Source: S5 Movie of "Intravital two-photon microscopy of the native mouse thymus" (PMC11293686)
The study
The authors open the chest of anaesthetised, ventilated mice, glue a small ring-shaped holder onto the thymus to limit motion from heart and lungs, and image the organ in place by two-photon microscopy. They compare untreated mice with mice given sublethal total body irradiation (4.5 Gy) about 24 h earlier.

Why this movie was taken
It is the representative recording of vessels in the irradiated thymus, in a 10-week-old UBC-GFP mouse. It is a single panel showing only the Evans blue channel, in grey, from a multichannel movie; the GFP and autofluorescence channels are not shown. Evans blue was injected into the blood to label vessels; red blood cells are unlabelled and would appear as dark shapes against the dye. The dye can also label the thymus capsule non-specifically. Videos in the study were recorded at 30, 60 or 120 frames per second; the rate for this file is not stated and no clock is printed. Scale bar about 50 µm.

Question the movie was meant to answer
What can be seen of the blood vessels and their contents in the living thymus after irradiation, and does anything move within them?

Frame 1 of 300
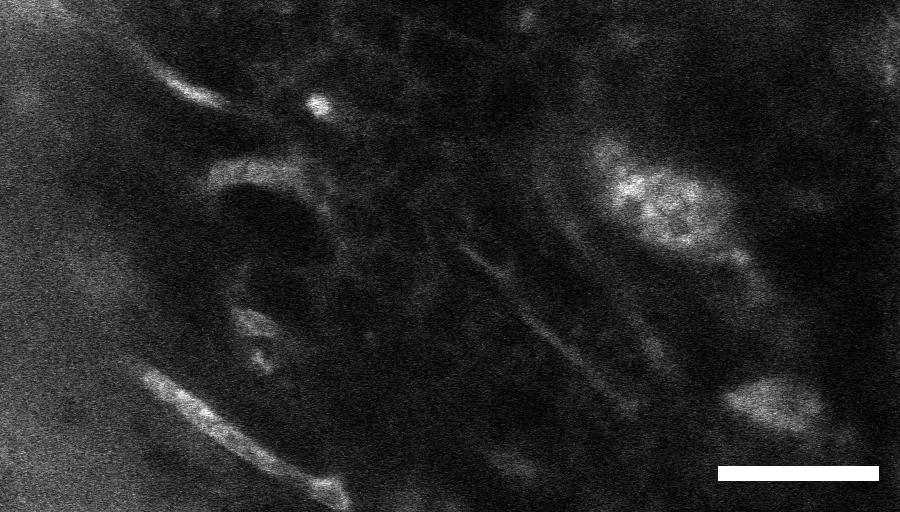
The thymus is fed by a network of capillaries that drain into venules. Blood brings oxygen and, more rarely, progenitor cells to the lobes, and mature T cells leave into it. Evans blue binds plasma albumin, so it fills the vessel lumen while red cells exclude it, and moving dark gaps would report flow. About 24 h before, 4.5 Gy was given; from other work, this dose kills many thymocytes, while endothelium is more resistant but may become leaky. The recording asks whether these vessels still hold plasma and carry cells.

At this moment several vessels contain dye. A slender, roughly 6 µm wide segment running through the tissue is probably a capillary, and short curved or tapering pieces are probably vessels passing through the optical plane. The largest profile, about 40 µm long, is probably a wider venule cut obliquely; its plasma is mottled with dark patches a few micrometres across, consistent with red cells, though noise contributes. The fainter thin lines could be capillaries or connective tissue. Diffuse dye along one side may be capsule staining or leakage, which this frame cannot separate. The dark spaces between are unlabelled tissue, so thymocyte loss cannot be judged here. One still frame cannot show whether blood is flowing.

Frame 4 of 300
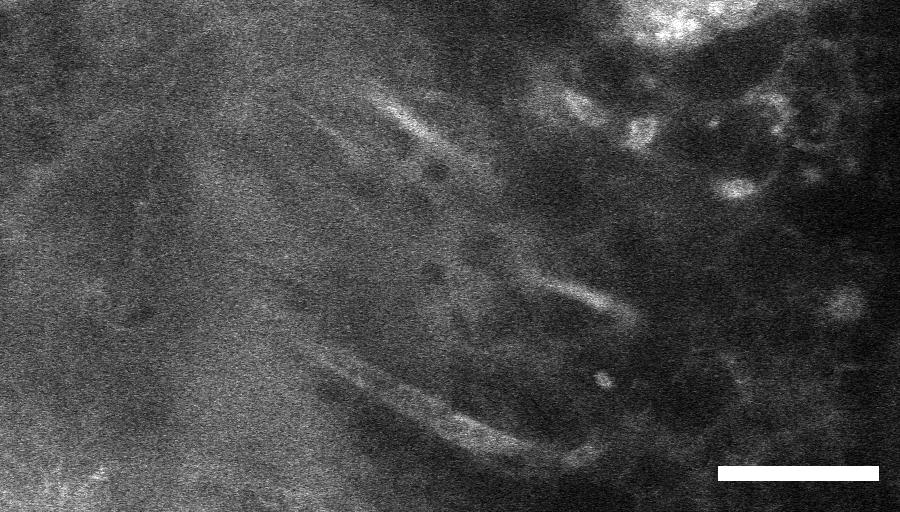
The thymus is being moved bodily by the heartbeat or breathing, despite the ring holder, so the optical plane now cuts a different slice of its vascular bed. Nearly every vessel profile is replaced in the first two steps. Then the tissue almost settles: over the last step the long, roughly 10 µm vessel and the slender capillary above it hold their places and mainly change brightness. Vessels cannot grow, open or close on this timescale, so their disappearance is not collapse.

The diffuse dye has also spread across about half the view, together with this shift. That favours stained capsule or subcapsular tissue tilting into the plane over fresh leakage, though older leakage remains possible. Round, dye-free spots about 8 µm wide there are probably unlabelled cells.

Dark patches interrupt the plasma in the long vessel, probably red cells, but their pattern changes while the plane is shifting, so flow is not yet demonstrated.

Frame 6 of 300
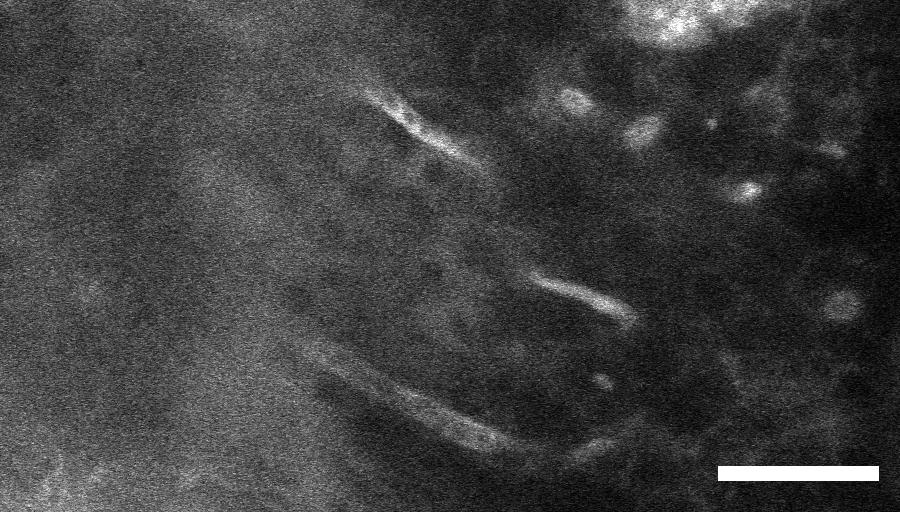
Blood is moving through the upper vessel, because the pattern in its plasma slides along the lumen while its course stays in place. From frame 5 to 6 the bright plasma and dark gaps shift about 4 µm in the direction away from its blurred upper end, as a file of red cells and plasma carried by flow would. With no stated frame rate this is about 0.13 mm/s at 30 frames per second, a modest capillary speed, and proportionally more at a faster rate.

The long lower vessel also shows different gaps in each frame, but its cells cannot be followed, so its direction and speed remain unknown. A small cross-cut vessel loses its dark centre as the plane shifts, so a departing cell and a change of depth are both possible. The wide profile cut by the edge of the view is different: its mottling stays largely the same from frame 5 to 6, so it gives no evidence of flow.

The thymus still drifts slightly in depth. The upper vessel is blurred at frame 4 and sharper afterwards while neighbouring dye-free cells fade and partly return, which points to a changing optical section rather than dilation. The diffuse dye also weakens, which argues against fresh leakage. The slender capillary shows no clear gaps, so its flow cannot be judged.

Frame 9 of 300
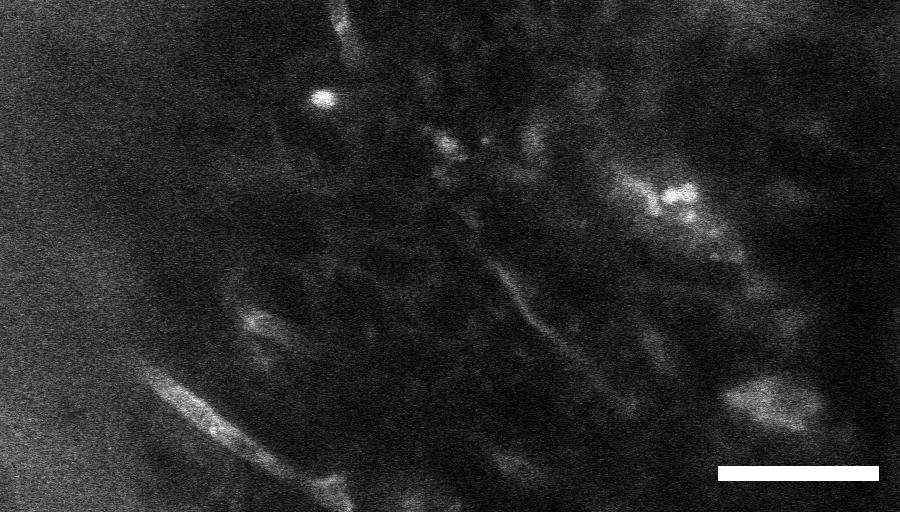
The thymus shifts again, carrying a new slice of its vascular bed into focus, so most vessels are replaced between frames 6 and 8 before their positions roughly hold through frame 9. In passing, at frame 7, the plane reveals a fork at the end of the upper vessel. At frame 8 one branch of this fork is probably what remains, as a cross-cut ring beside a longer arm.

The long lower vessel of the earlier frames shrinks to a short remnant, while a second lower vessel, closer to the organ's edge, comes into view at frame 8 and flares at one end by frame 9, probably at another branch point. The diffuse dye retreats toward one side with this movement, further supporting stained capsule or subcapsular tissue rather than fresh leakage.

Flow cannot be judged across this shift. Between frames 8 and 9 the cross-cut vessel, about 9 µm wide, changes from a plasma ring around a dark centre to fully filled, as if a red cell had left, but the plane is still moving, so depth could do the same.

Very bright clumps a few micrometres across appear along another broad profile in frame 9. They could be dye-laden perivascular cells, concentrated plasma or stained wall; one frame cannot decide.

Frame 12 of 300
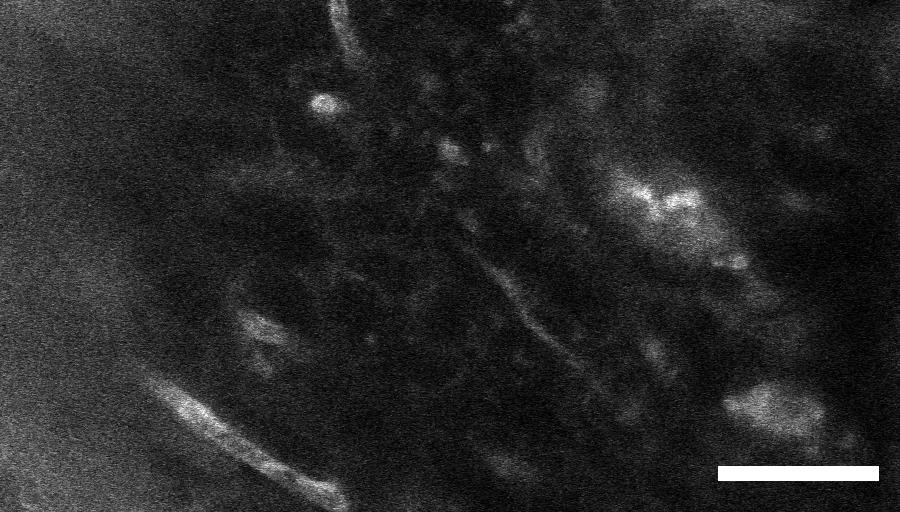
Blood is probably moving through the second lower vessel, the one nearer the organ's edge that came into view as the thymus shifted: its outline holds while its contents change in every frame. Elongated dark gaps edged by brighter plasma stand out at frame 10, then give way to different patterns at 11 and 12, as expected if red cells are replaced between frames. The cross-cut vessel also dims and mottles, then refills. No single gap can be tracked here, so direction and speed in this vessel stay unknown.

The thymus now wobbles only slightly. The arm of the forked vessel almost vanishes at frame 10 and returns, and the lower vessel's flare comes and goes, so part of the flicker is still depth motion.

By contrast, the very bright clumps along the broad profile keep roughly their V-shaped arrangement across all four frames. This weakens the idea of freely flowing plasma and favours something fixed, perhaps dye-laden perivascular cells or stained vessel wall. Beside them, a ring about 5 µm wide sharpens; it could be a small capillary cut across or a cell with dye around an unlabelled centre.

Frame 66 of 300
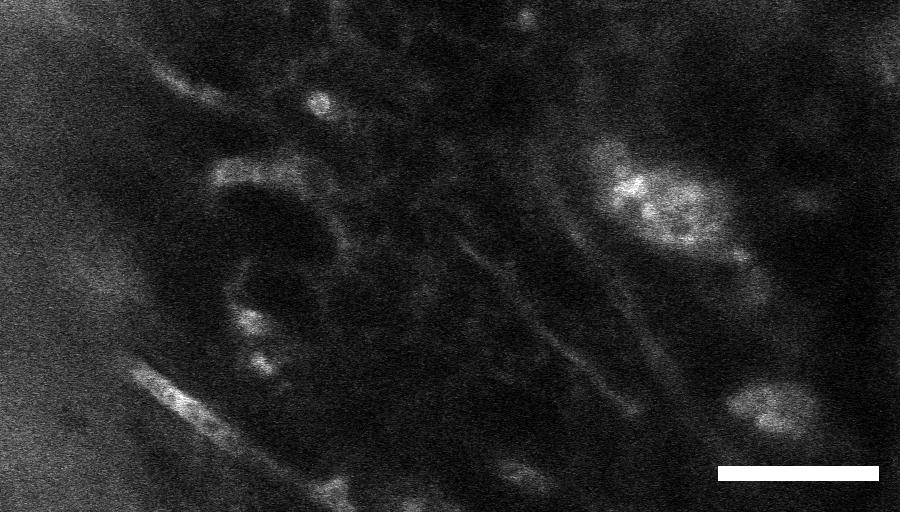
Blood flows steadily through the forked vessel, always away from the fork. Whenever the strokes bring this vessel into the plane, for example at frames 16-19, 36-40 and 70 percent of the other returns, bright plasma and dark gaps slide along it by roughly 4 µm per frame, about 0.12 mm/s if the recording ran at 30 frames per second. The direction is the same while the tissue moves in and while it moves out, which a changing depth alone would not produce.

The vascular bed looks unchanged after several cycles of thymic motion. Frame 65 shows nearly the same section as frame 12, with its vessels still dye-filled and of similar width. In frame 66 another part of the recurring stroke brings in a roughly 8 µm vessel arching around dye-free tissue and a fuller cut of the wide profile I took for a venule.

That profile behaves differently from the flowing vessel. Its bright clumps regain their V shape at frame 65, and its mottling largely repeats in frames 55, 56 and 66, so its dye looks fixed or its blood stalled. The cross-cut vessel's dark centre recurs at 55 and 66, so depth may explain part of its changes. The diffuse dye spreads and retreats with each stroke without net gain, arguing against ongoing leakage.

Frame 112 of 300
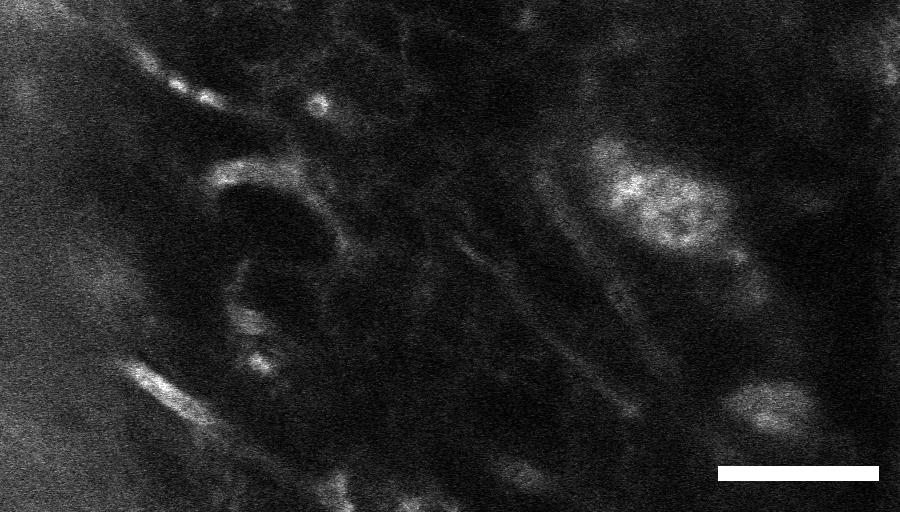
Flow in the forked vessel slows and then stops for a moment. At frames 70-73 its plasma pattern still slides away from the fork by 4-6 µm per frame; at frames 92-95 the step falls from about 4 to under 2 µm. At frames 105-108 a bright, cell-poor stretch of plasma about 15 µm long stays parked just beyond the fork, and the dark cells further along barely move, although the tissue shifts in depth meanwhile. A leukocyte plug, blood diverted upstream, or the moving organ pinching a feeding vessel could each do this; nothing here separates them.

Red cells are probably passing single file through the upper capillary. In frame 112 its plasma is broken into bright beads roughly 10-13 µm apart with dark gaps between them, whereas the closely matching section at frame 56 had a different, longer pattern. Single file is typical when a lumen is about as narrow as the cells.

The vascular bed itself is unchanged. The arching vessel returns at a similar width, and the diffuse dye shows no net gain, again arguing against ongoing leakage. The broad mottled profile keeps almost the same bright and dark pattern in frames 66 and 112, so it holds fixed dye or stalled blood rather than flowing cells.

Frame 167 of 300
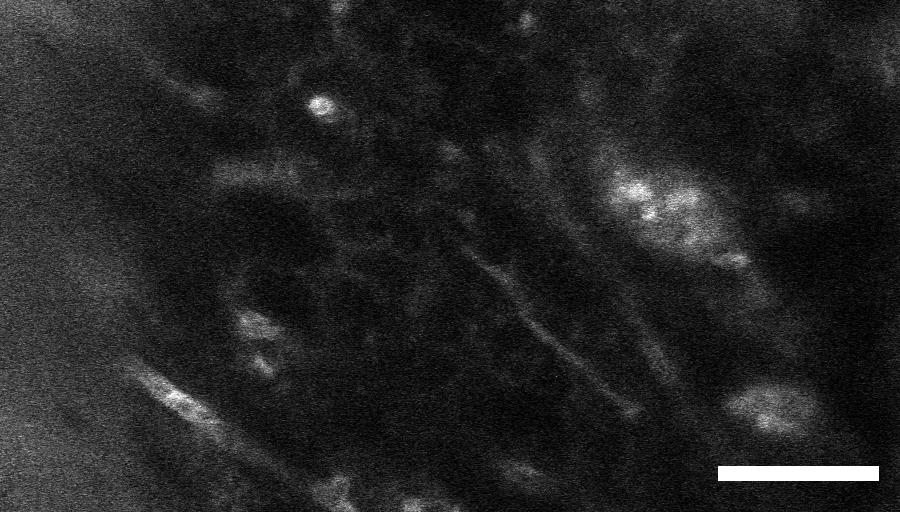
Flow resumes in the forked vessel. The bright plasma no longer sits beyond the fork, and at frames 125-129 the pattern again slides away from the fork by roughly 2-4 µm per frame, then by 4-6 µm at 148-151 and 2.5-5 µm at 160-163. The earlier arrest was therefore brief, a pause of a few strokes at most rather than a lasting blockage.

The short capillary, about 5 µm wide, is weaker evidence. Its plasma is dim in the middle at frames 159 and 160, continuous at 161 and 162, then dimmer again, but the forked vessel's arms open and close with it, so a curved capillary entering and leaving the plane explains much of this.

The mottled profile looks smaller than at frame 112 because the plane grazes it: it shrinks further from frame 156 to 157 while the V-shaped clumps sharpen. The clumps and the mottled body are therefore parts of one structure at slightly different depths.

The tissue moves to two rhythms, one about every 11 frames and a weaker one about every 8. At 30 frames per second these would be near 160 and 220 per minute, suiting ventilation and a slowed heartbeat; at 120 the second would be faster than a mouse heart normally beats. Vessel widths and diffuse dye show no lasting change.

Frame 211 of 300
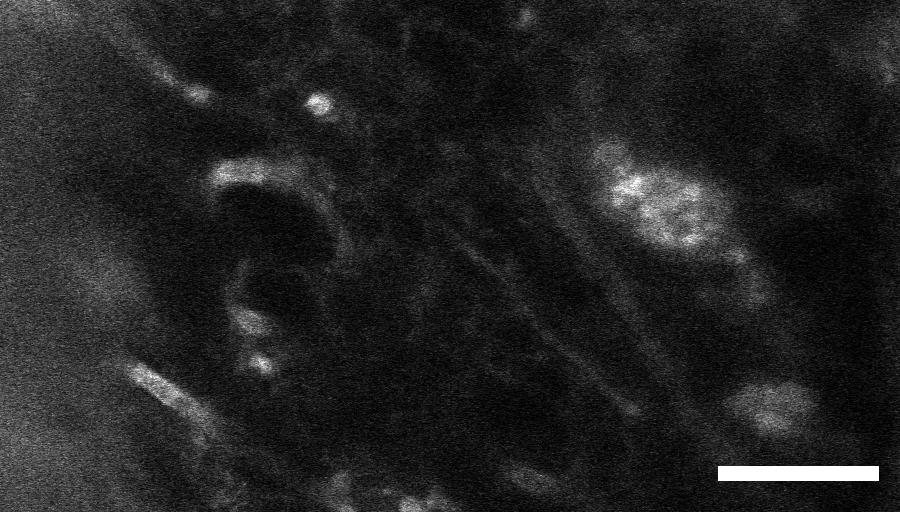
Red cells keep passing through the forked vessel one behind another. At frame 207 dark bands cross its plasma every 6-7 µm or so, roughly a mouse red cell's diameter. Its pattern moves about 4 µm per frame away from the fork in most of the frames that show it, including 181-184, 194-197 and 204-207, so flow after the brief arrest is back near its earlier pace.

The arching vessel and the capillary beside it also differ at a similar phase: broken, beaded plasma at frame 201, then a smoother arch and a dimmer capillary at 211. Small depth differences may contribute, and no cell can be followed there.

The mottled body appears in full again at frames 178, 201 and 211 with largely the same bright and dark pattern. At 210 the plane grazes its V-shaped clumps, and one frame later it cuts the wide section, so its changing size is depth, not emptying or refilling.

The arching vessel curves around a dye-free space 25-35 µm across. In the companion three-channel recording of this field the space is filled by GFP-positive tissue, so it is probably packed cells rather than a fat cell. Vessel calibres and diffuse dye show no lasting change, so the bed stays perfused without visible ongoing leakage.

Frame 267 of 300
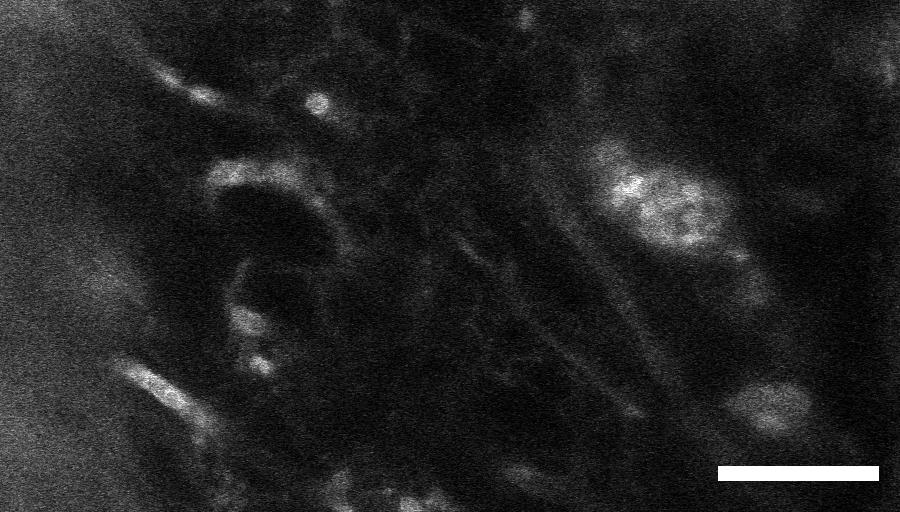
The profile I first took for a flowing venule holds fixed dye or stalled blood. At the same phase of thymic motion, in frames 211, 257 and 267, nearly the same bright and dark patches recur inside it, and its V-shaped clumps match between 256 and 266. Flowing red cells would reshuffle this pattern. Stained stroma, dye-laden cells or a venule whose blood has stopped could explain it; this channel cannot separate them.

The forked vessel shows the contrast. At frames 237-240, 250-253 and 261-263 its plasma pattern slides away from the fork by mostly 3-5 µm per frame, the same direction and pace as before. Flow in this irradiated thymus is therefore local to particular vessels in what can be shown, rather than absent.

The short capillary is dim in the middle at frames 260 and 264 but continuous at 263, which fits a curved vessel entering and leaving the plane.

The upper capillary shows two bright beads at 267 where the closely matching 211 had mainly one, so its contents also change, although no cell can be followed. The cross-cut vessel differs slightly in filling between 256 and 266, where depth is not equal. Vessel calibres and diffuse dye show no lasting change.

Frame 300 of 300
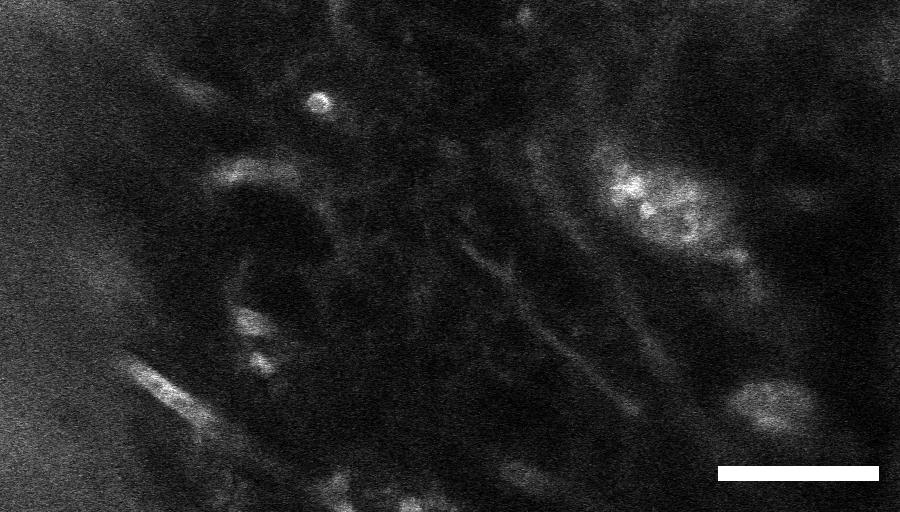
The irradiated thymus ends the recording with its vessels still holding dyed plasma and with blood still flowing in the forked vessel. At frames 271-274 bright plasma slides away from the fork by 3.5-5.5 µm per frame, and it does so again at 284-286 and 296-297. That is about 0.1-0.2 mm/s if the recording ran at 30 frames per second. The upper capillary is beaded at 267 but a smoother streak at 290, a closely similar section, so cells probably pass there too.

The largest changes are again the stroke carrying different depths into view. The diffuse dye peaks near frame 295 and then retreats, with no visible lasting leakage. At frames 296 to 297 the long lower vessel of this depth breaks into brighter ends and a dimmer middle. The same dimming returns whenever the plane lies slightly differently, so it is weak evidence for passing cells.

The cross-cut vessel's dark centre recurs at 289 and 300, so depth may explain much of its change. The mottled body's bright clumps also return, favouring fixed dye or stalled blood. The bed therefore appears structurally preserved and at least partly perfused over this recording, but without an untreated comparison the irradiation effect cannot be judged here.

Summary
Thymic capillaries and venules bring oxygen and progenitors to the lobes and carry mature T cells away. Evans blue on albumin fills their plasma, while red cells exclude it.

From frame 1 to 300 (10, 5 or 2.5 s at 30, 60 or 120 frames per second), the largest event was the thymus being moved through the optical plane. Two rhythms overlap: about 27 strokes, one per 11 frames, and a weaker one every 8 frames. At 30 frames per second these are near 160 and 220 per minute, suiting ventilation and a slowed heartbeat; at 120 the second is too fast for a mouse heart.

Between strokes, vessels returned at the same widths, about 5, 7 and 8 µm in four measured vessels. Diffuse dye rose and fell with the strokes without net gain, fitting stained capsule better than fresh leakage; in the companion three-channel movie it lies outside the dense GFP-positive tissue. Plasma and red cells slid along the forked vessel throughout, except for a brief arrest around frames 105-108. The mottled body, which I first read as a flowing venule, kept its pattern.

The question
Yes: vessels about 24 h after irradiation hold dyed plasma, keep their calibre (frames 1, 66, 211, 300) and carry moving blood. The clearest case is the forked vessel. Its plasma gaps shift about 4 µm per frame away from the fork, twice and three times as far over two and three frames, in the same direction whichever way the tissue moves (16-19, 125-129, 271-274). That is about 0.12 mm/s at 30 frames per second. Flow slowed at 92-95, stopped at 105-108 with a 15 µm plasma plug parked beyond the fork, and had resumed by 125. Changing beads in the upper capillary at 56, 112 and 201 suggest flow there too. In other vessels direction and speed remain unknown. An untreated vessel in the companion control movie also moves about 4 µm per frame, but one vessel from each cannot show or exclude an irradiation effect.

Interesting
1. The mottled body keeps its bright and dark patches at 66, 211 and 300. It could be a venule with stalled blood, stained stroma, or dye-laden cells; in other work, thymic dendritic cells reach through vessel walls and take up blood-borne macromolecules (PMC8553756). I am confident that its pattern is fixed, but not of its identity. Endothelial and myeloid antibodies, plus a second injected plasma dye, would separate these.

2. Flow in the forked vessel stops and restarts. A leukocyte plug, diversion upstream, or compression by the moving organ could explain it. The arrest is clear, its cause a guess. Labelled leukocytes and longer recordings with heart and ventilator traces, in untreated and irradiated mice, would test this.

3. A vessel arches around a dye-free space 25-35 µm across at 1, 66, 211 and 300. The companion GFP channel shows GFP-positive tissue there, so packed cells are likelier than an adipocyte. My confidence is moderate, since single cells are not resolved. Nuclear and lymphocyte labels, compared with untreated thymus, would show what it holds.

